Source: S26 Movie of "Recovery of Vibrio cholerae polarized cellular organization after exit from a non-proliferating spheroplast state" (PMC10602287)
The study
L-arabinose (L-Ara) turns the normally rod-shaped bacterium V. cholerae into non-proliferating spherical cells (spheroplasts). The authors remove L-Ara and use live time-lapse microscopy to ask what then happens to cell shape, the cell-wall and division machineries, and the two chromosomes, Chr1 and Chr2.

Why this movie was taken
It follows two Chr1 loci in cells lacking matP, the gene for a chromosome terminus organisation protein; a companion movie shows the same loci with matP present. Green: YGFP-ParB(pMT1) bound to a parS site next to the replication origin, oriC1. Red: LacI-RFPT bound to a lacO array next to the replication terminus region, ter1. Strain EGV326 (N16961 derivative), on M9 minimal medium agarose pads at 30°C after L-Ara removal. Panels, left to right: bright field (reconstructed from a focal stack), green, red, and green-red merge; fluorescence was taken at one focal plane. One frame every 5 min, 75 frames; no clock or scale bar is printed.

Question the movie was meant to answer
Without MatP, how do the number and positions of oriC1 and ter1 foci change over time, relative to each other and to cell shape?

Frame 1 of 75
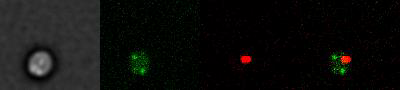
This cell is a wall-compromised Vibrio cholerae spheroplast, just released from L-arabinose, and it must rebuild a rod while still handling its chromosomes. In normal rods, the ParAB1 system and the polar protein HubP hold oriC1 near a pole [PMC9140986]. One replicated copy then travels to the opposite pole, while ter1 moves from the new pole toward mid-cell. MatP normally binds matS sites around the terminus and keeps sister ter1 copies together at mid-cell until division begins [PMC4177673]. Deleting matP tests whether recovering cells can still order and separate their termini without that tether, once poles and a long axis return.

For now the cell is round to slightly oval, with no obvious poles or constriction. YGFP-ParB(pMT1) marks two faint oriC1 foci, well apart near the cell edge, over diffuse unbound protein. LacI-RFPT marks one intense ter1 focus, off-centre near the edge and away from both origins. That focus is elongated, with two barely resolved maxima, so ter1 has probably already been copied and its sisters lie almost touching. Two origins with a paired terminus would then mean two Chr1 copies, rather than one partly replicated chromosome. Because fluorescence comes from one focal plane of a sphere, further foci could lie above or below it. Whether replication is active or stalled cannot be told from one frame.

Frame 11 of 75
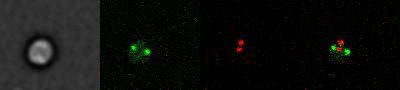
The cell has not begun rebuilding a rod: over about 50 min it stays round, with no clear growth, pole or constriction, but its chromosomes shift inside it. The elongated ter1 focus resolves into two within the first 10 min. The pair nearly merges again around 25 min, then is seen apart through to now, usually a third to nearly half a cell diameter from each other. The first focus was therefore probably two overlapping sisters, so Chr1 was likely already replicated through ter1, rather than only partly copied.

Two oriC1 foci persist, though one sometimes fades, most simply by leaving the focal plane. They now lie on opposite sides of the cell, with ter1 copies between and to one side of them. The axes joining each pair keep changing direction, as expected if no stable poles anchor the DNA, though rolling of the sphere could contribute. In the matP-positive companion cell, ter1 usually stays as one compact focus at a fixed edge of the cell over the same interval. The early, loose ter1 separation here therefore fits loss of MatP tethering, although this compares one cell with one cell.

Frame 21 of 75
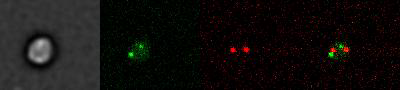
The spheroplast's two sister termini now spread well apart, even though the cell has not elongated or begun to divide. The ter1 foci, close neighbours at 50 min, reach nearly opposite sides of the cell within about 10 min, some 0.7 of a cell diameter apart. They stay more than half a diameter apart until about 85 min, draw closer at 90 min, then part again. They never fuse at the sampled times, so the copies are physically resolved but apparently free to wander. Loss of MatP tethering would allow this: in the matP-positive companion cell at the same stage ter1 remains one compact focus or a touching pair. Tumbling in depth could also change the apparent spacing here.

The oriC1 pair also persists, with one focus often dim. The two pairs first form crossing axes, but now one origin lies beside a ter1 copy and the other between the two. This is neither the ordered origin-at-pole, terminus-at-mid-cell layout of rods nor a stable alternative. Counts stay at two and two, so no extra copy of either locus is resolved. From about 90 min one flank of the cell starts to flatten, the first hint that its envelope is losing spherical symmetry.

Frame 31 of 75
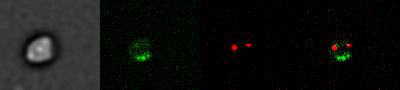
The cell is losing its spherical symmetry because one flank flattens, yet its chromosomes still show no lasting order. The flank straightens by about 110 min and is very slightly hollow from 120 min, leaving blunt corners at its ends. In companion cells with a labelled periplasm, such flattening faces an enlarged pocket of periplasm on one side of the cytoplasm. The same is probably true here, so the bright outline would show the cytoplasm being reshaped inside a larger envelope. No marker reports periplasm or wall synthesis in this cell. The corners are not yet defined poles, and there is no clear elongation or constriction.

The two ter1 copies draw close at 115 min, move to well-separated sites by 135 min along a tilted axis, then come somewhat closer again. They remain distinct, which supports resolved sisters wandering without a stable mid-cell position.

The oriC1 foci are often weak against unbound YGFP-ParB, but no more than two clear ones show until 140 min. One bright origin sits between the termini at 115 min. At 145 min about four weak spots appear, and by 150 min the oriC1 signal forms a lumpy band of about three along the cell edge, away from both ter1 foci. This could be clustered origins including newly copied ones, or origins moving during exposure; two frames cannot establish re-initiation.

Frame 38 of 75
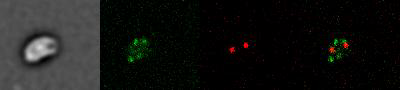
The cytoplasm now appears to be wrapping around an enlarged pocket of periplasm as the cell turns its lopsided sphere into a short, curved body, and Chr1 has probably restarted replication before an ordered axis exists. The flattened flank becomes a visible indentation by 165 min and deepens, and its two lips close around it. By 185 min the cell is bean-shaped, with a dark pocket near that end. Companion cells with a labelled periplasm go through the same sequence, and there the dark pocket is filled with periplasmic marker. The indentation is therefore probably periplasmic engulfment, not a division septum.

The oriC1 band seen at 150 min breaks into three or four foci by 155 min, and four are distinguishable at 165-175 min and again, more faintly, at 185 min. After more than two hours with no more than two clear origins, four origins with two main ter1 foci fit re-initiation on both sister chromosomes. In the matP-positive companion cell too, about four origins are present while the cell is still round, so restarting Chr1 before elongation is not peculiar to losing MatP.

The two ter1 copies approach at 160 min, then separate again, still without merging. Origins occupy both ends and flanks and rearrange between frames, so elongation has not yet imposed stable positions. A faint third ter1 spot at 155 min does not persist.

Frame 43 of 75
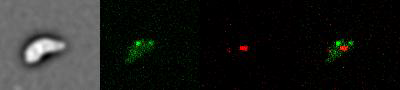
The cell now completes the engulfment of its periplasmic pocket and becomes a curved, tapered body with a clearer long axis but unequal ends. The end with the dark pocket extends and narrows, mostly between 190 and 200 min, while the pocket shrinks and vanishes. Diffuse YGFP-ParB stays behind: the outline reaches well past the edge of the cytoplasmic signal by 200-205 min. In a companion cell the equivalent tip is filled with periplasmic marker, so this tip is most likely periplasm with little cytoplasm in it. A thin or defocused tip could add to the effect.

The oriC1 foci now spread along this axis, with about four at 200 min. By 210 min only two are clear, both toward the tapered side; the focus near the broad end has faded, probably by leaving focus.

The ter1 sisters stay apart through 205 min. At 210 min one focus is broad and bright, while only a faint spot remains at the other's site. This could be a newly copied pair, two sisters converging, or movement during exposure. Elongation has not yet fixed ter1 in place.

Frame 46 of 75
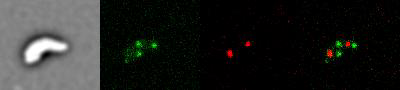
The cell's Chr1 copies now take up their first recognisable order along the new long axis, while the curved body smooths and its tapered end lengthens only slightly. Four oriC1 foci reappear at 215 min: one near the broad end, two side by side around the bend, and one toward the tapered end, still short of its tip. Three are clear at 225 min, with the broad-end focus now faint, so the earlier drop to two was probably loss of focus.

The two ter1 sisters lie on either side of the bend, each between an outer origin and the middle pair. This fits two sister chromosomes with duplicated origins, one in each half of the cell. The ter1 focus near the broad end brightens again by 215 min and the other becomes compact by 220 min, which argues against the convergence or lasting ter1 duplication suggested at 210 min. Separation into halves evidently can occur without MatP, but three frames do not establish stability, and no division constriction is visible.

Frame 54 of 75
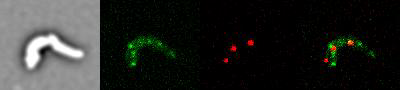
The cell is now growing rapidly as a rod and has probably begun dividing between its two chromosome-bearing halves. From 230 min it lengthens markedly, mostly through the narrow arm, while the broad arm slims. A notch appears at the bend by 240 min and persists, deepening on the outer side by 260-265 min. Its persistence between two DNA masses suggests a septum, although a sharp kink could look similar and YGFP-ParB shows no clear cytoplasmic break. In a companion cell, the division protein FtsK collects at the outer side of a similar bend, which makes a septum here more plausible without proving it.

Both ter1 foci look double at 235 min, giving four copies, so a new round of replication has probably reached the terminus on both chromosomes. In the broad half the sisters stay resolved and are well apart by 260 min, with one displaced toward the cell end. In the other half they are double again at 245 min but otherwise overlap as one focus, which now sits beside the notch. Early parting of sisters is expected without MatP, yet the two pairs differ, so close association can also last for a while.

OriC1 foci rise from about four to roughly six or seven along the cell, including one toward each end. Further initiation is possible, but diffuse signal makes the count uncertain.

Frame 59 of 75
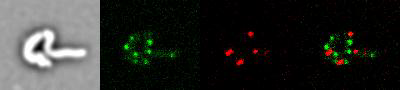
The cell's second pair of sister termini now parts for good, and its growth folds it sharply without yet separating its halves. The ter1 focus beside the notch is large at 270 min and resolves into two by 275 min. One copy stays near the bend while the other moves into the narrow arm. These sisters had already looked double at 235 and 245 min, so they probably stayed close for about half an hour after being copied. With the pair in the broad half, this makes four lasting ter1 copies. From 285 min a fainter fifth spot lies beyond the narrow-arm copy and is still there at 290 min, so that terminus is probably duplicating too. The two foci in the broad half are broad by 290 min.

OriC1 foci number seven or eight from 275 min, roughly two per ter1, consistent with about four chromosomes replicating again. The loci broadly alternate along the body, and one origin stays in the distal narrow arm, short of its tip.

The notch persists as a hinge, supporting a septum, but no gap opens. After 280 min the broad arm swings in until its end meets the narrow arm, probably buckling as elongation meets resistance from pad or adhesion.

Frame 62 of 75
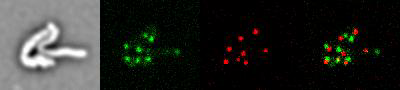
The cell now most likely divides at the hinge, while ter1 copies on several of its chromosomes separate almost together. At 295 min a seam appears where the notch was, and by 305 min it runs between two offset tips lying side by side. The halves slide past one another as a rigid kink would not, supporting the septum reading, though membrane fission is not directly shown.

Over the first 10 min ter1 rises from four main foci, two already broad, to about eight, and these remain at 305 min. OriC1 dips to five or six, probably through focus loss, then returns to about eight. Near-equal numbers suggest that the round begun earlier has finished.

The narrow daughter has ter1 at its apparent new pole and oriC1 toward the opposite end, as in newborn rods, so MatP is not essential for that placement here. Its share looks smaller, roughly three ter1 against five, so partitioning may be unequal.

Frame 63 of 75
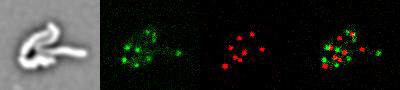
The cell holds its ter1 number steady over these 5 min and rearranges loci locally, with no clear sign of a new round of replication. Eight ter1 foci and about nine oriC1 foci are visible. The extra origin, in the hooked arm, could be a new copy or one returning to focus, so near-equal numbers still suggest that the previous round has finished.

In the lower body, two ter1 foci that were apart now sit side by side, and an origin that overlapped one of them has moved clear. Origins surround the pair, loosely resembling the ori–ter–ter–ori layout of a predivisional rod. Without MatP this may be a chance approach rather than stable pairing. In the hooked arm, a ter1 focus that lay near the tip, beyond two origins, now sits between them, so terminus placement there is still mobile. In the thin extended arm, the oriC1 focus stays near the far end while ter1 remains on the body side, slightly farther from it.

The outline barely changes apart from a tighter hook, and no new gap confirms fission.

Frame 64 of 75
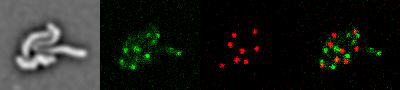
The lower body now appears to be separating from the hooked arm, probably by a further division at the outer bend around the dark pocket. A dark break parts their outlines there, and the lower body ends in a blunt tip projecting past the arm, as two new poles sliding apart would. The bright field was overexposed 5 min ago and is not now, so the break may have formed earlier than it seems; the projecting tip is the stronger sign. One frame does not prove fission, and a tightened fold could mimic it.

Ter1 content is unchanged at eight, with nine or ten oriC1 foci. A second, fainter oriC1 spot has appeared in the thin arm, perhaps a newly separated sister origin.

The ter1 pair in the lower body parts again, so its closeness was probably a chance approach. A third ter1 copy lies near the apparent new pole, but with an origin beside it, so this is not a clean ter-to-ori layout. In the thin arm, ter1 shifts farther toward the body while oriC1 stays near the far end.

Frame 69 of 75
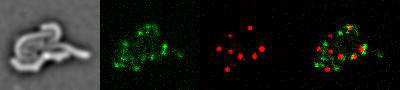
The microcolony keeps growing by lengthening and sliding its cell bodies, while ter1 stays at about eight copies and origins multiply. The hooked arm lengthens and curls, its lower end turns inward beside the lower body by 335-340 min, and the dark pocket between them shrinks to a small gap. The lower body's blunt tip keeps projecting outward past the arm. Such independent movement of the two ends fits the division inferred earlier, though fission itself is still unseen. A notch persists in the lower body, either a kink or a future division site.

Two oriC1 foci are clear in the thin arm at 320 and 330 min, so that chromosome has probably begun a new round. Overall, origins rise from nine or ten to about eleven or twelve at 320-325 min, and then to about twelve to fourteen, against eight termini. This suggests re-initiation on several chromosomes, although flicker limits the count. By 340 min a large ter1 focus lies farther toward the thin arm, beside a bright origin, while the distal origin has faded. Termini and origins thus still shift between frames without MatP, although this movie alone cannot assign the mobility to its loss.

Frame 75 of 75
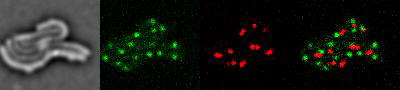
The recovering lineage now behaves as a proliferating microcolony, most likely completing several divisions while Chr1 keeps replicating. Between 345 and 350 min the hooked arm's outer bend opens into staggered ends stacked beside the lower body. A second body slides along the thin arm until their tips lie nearly level by 370 min. Independent ends like these favour separate cells over folds, though fission itself is still not resolved.

OriC1 rises to about fifteen foci, and many are sharper, strengthening the case for re-initiation. Ter1 fluctuates between about eight and ten, then reaches at least ten in the last two frames. Some termini have therefore probably been copied, including a close pair at the base of the thin arm.

In the doubled arm, paired origins occupy both ends with ter1 between, fitting two parallel rods with ori–ter–ori order. Recovery, ter1 separation and broad chromosome order thus appear possible without MatP. What differs most from the matP-positive companion is earlier: there ter1 sisters stay together at one edge through rounding and the first elongation, whereas here they had already wandered apart.

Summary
A wall-compromised *V. cholerae* spheroplast keeps its chromosomes while it rebuilds a rod, and then returns to growth and division. For about 90 min the cell stayed nearly round. It usually held two oriC1 foci, and its elongated ter1 focus resolved into two by 10 min, so Chr1 was probably already copied. These loci wandered without lasting order, and the ter1 sisters were often more than half a cell diameter apart. One flank flattened from about 90–120 min, indented by 165 min and closed around a dark pocket by 185 min. The pocket vanished into a tapered tip by 200–210 min. Companion cells with a labelled periplasm show the same sequence, so the cytoplasm probably engulfed an enlarged, one-sided periplasm. About four origins at 155–175 min suggest that replication restarted before a clear axis formed. By 215 min, origins and termini were distributed to both halves. From 230 min the cell elongated quickly as a bent rod, with a persistent notch from 240 min. Four ter1 copies showed briefly at 235 and 245 min and lastingly from 275 min, with about eight by 300–305 min. Sliding, staggered ends after 295 min suggest divisions, although fission was never resolved. By 370 min a microcolony held about fifteen origins and at least ten termini.

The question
The movie answers this partly. OriC1 foci rose from two (frame 1) to about four (frames 34–36), eight (frame 62) and fifteen (frame 75). Ter1 rose from one elongated focus to two (by frame 3), four (frames 48 and 50, then from 56), eight (frame 62) and at least ten (frames 74–75), generally following origin duplication. In the sphere, both loci shifted without fixed positions (frames 1–31). Order appeared with elongation: ter1 lay between outer and middle origins at frame 44, and some later rods resembled ori–ter–ori (frame 75), though positions still changed. In the matP-positive companion cell, ter1 instead stayed as one compact focus or a close pair at one edge through the round stage and the first elongation, while origins also reached about four. Premature separation and wandering of ter1 is thus the likeliest effect of losing MatP, in line with earlier work in rods, where MatP delays ter1 sister separation [PMC4177673]. Single-plane fluorescence makes counts uncertain, and this compares one lineage with one.

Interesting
1. Replication apparently restarted before a long axis formed (145–175 min). No more than two clear origins were seen until 140 min, and the matP-positive companion also reached about four while round, so initiation may not need rod shape or division. Confidence is moderate to good; single-plane imaging could still hide origins. Z-stacks with a labelled replisome, such as fluorescent SSB or DnaN, would test this.

2. The first growth direction lay where the periplasmic pocket had been: that end indented, closed, and became the tapered tip and then the fast-growing narrow arm, with YGFP-ParB lagging behind the outline (200–210 min). Confidence that the pocket is periplasm is good, because companion cells with periplasmic mCherry match it step by step; that it sets the growth axis is a guess. Periplasmic and inner-membrane markers with a fluorescent D-amino acid in the same cell would show where wall is made.

3. Around 305 min, about three ter1 copies lay in the narrow daughter and five in the other. Early divisions may share chromosomes unequally. Confidence is low to moderate, because cell boundaries are uncertain. Membrane and DNA labels with Chr2 loci, tracked across many lineages with and without matP, would test whether daughters inherit unequal genomes and whether they survive.

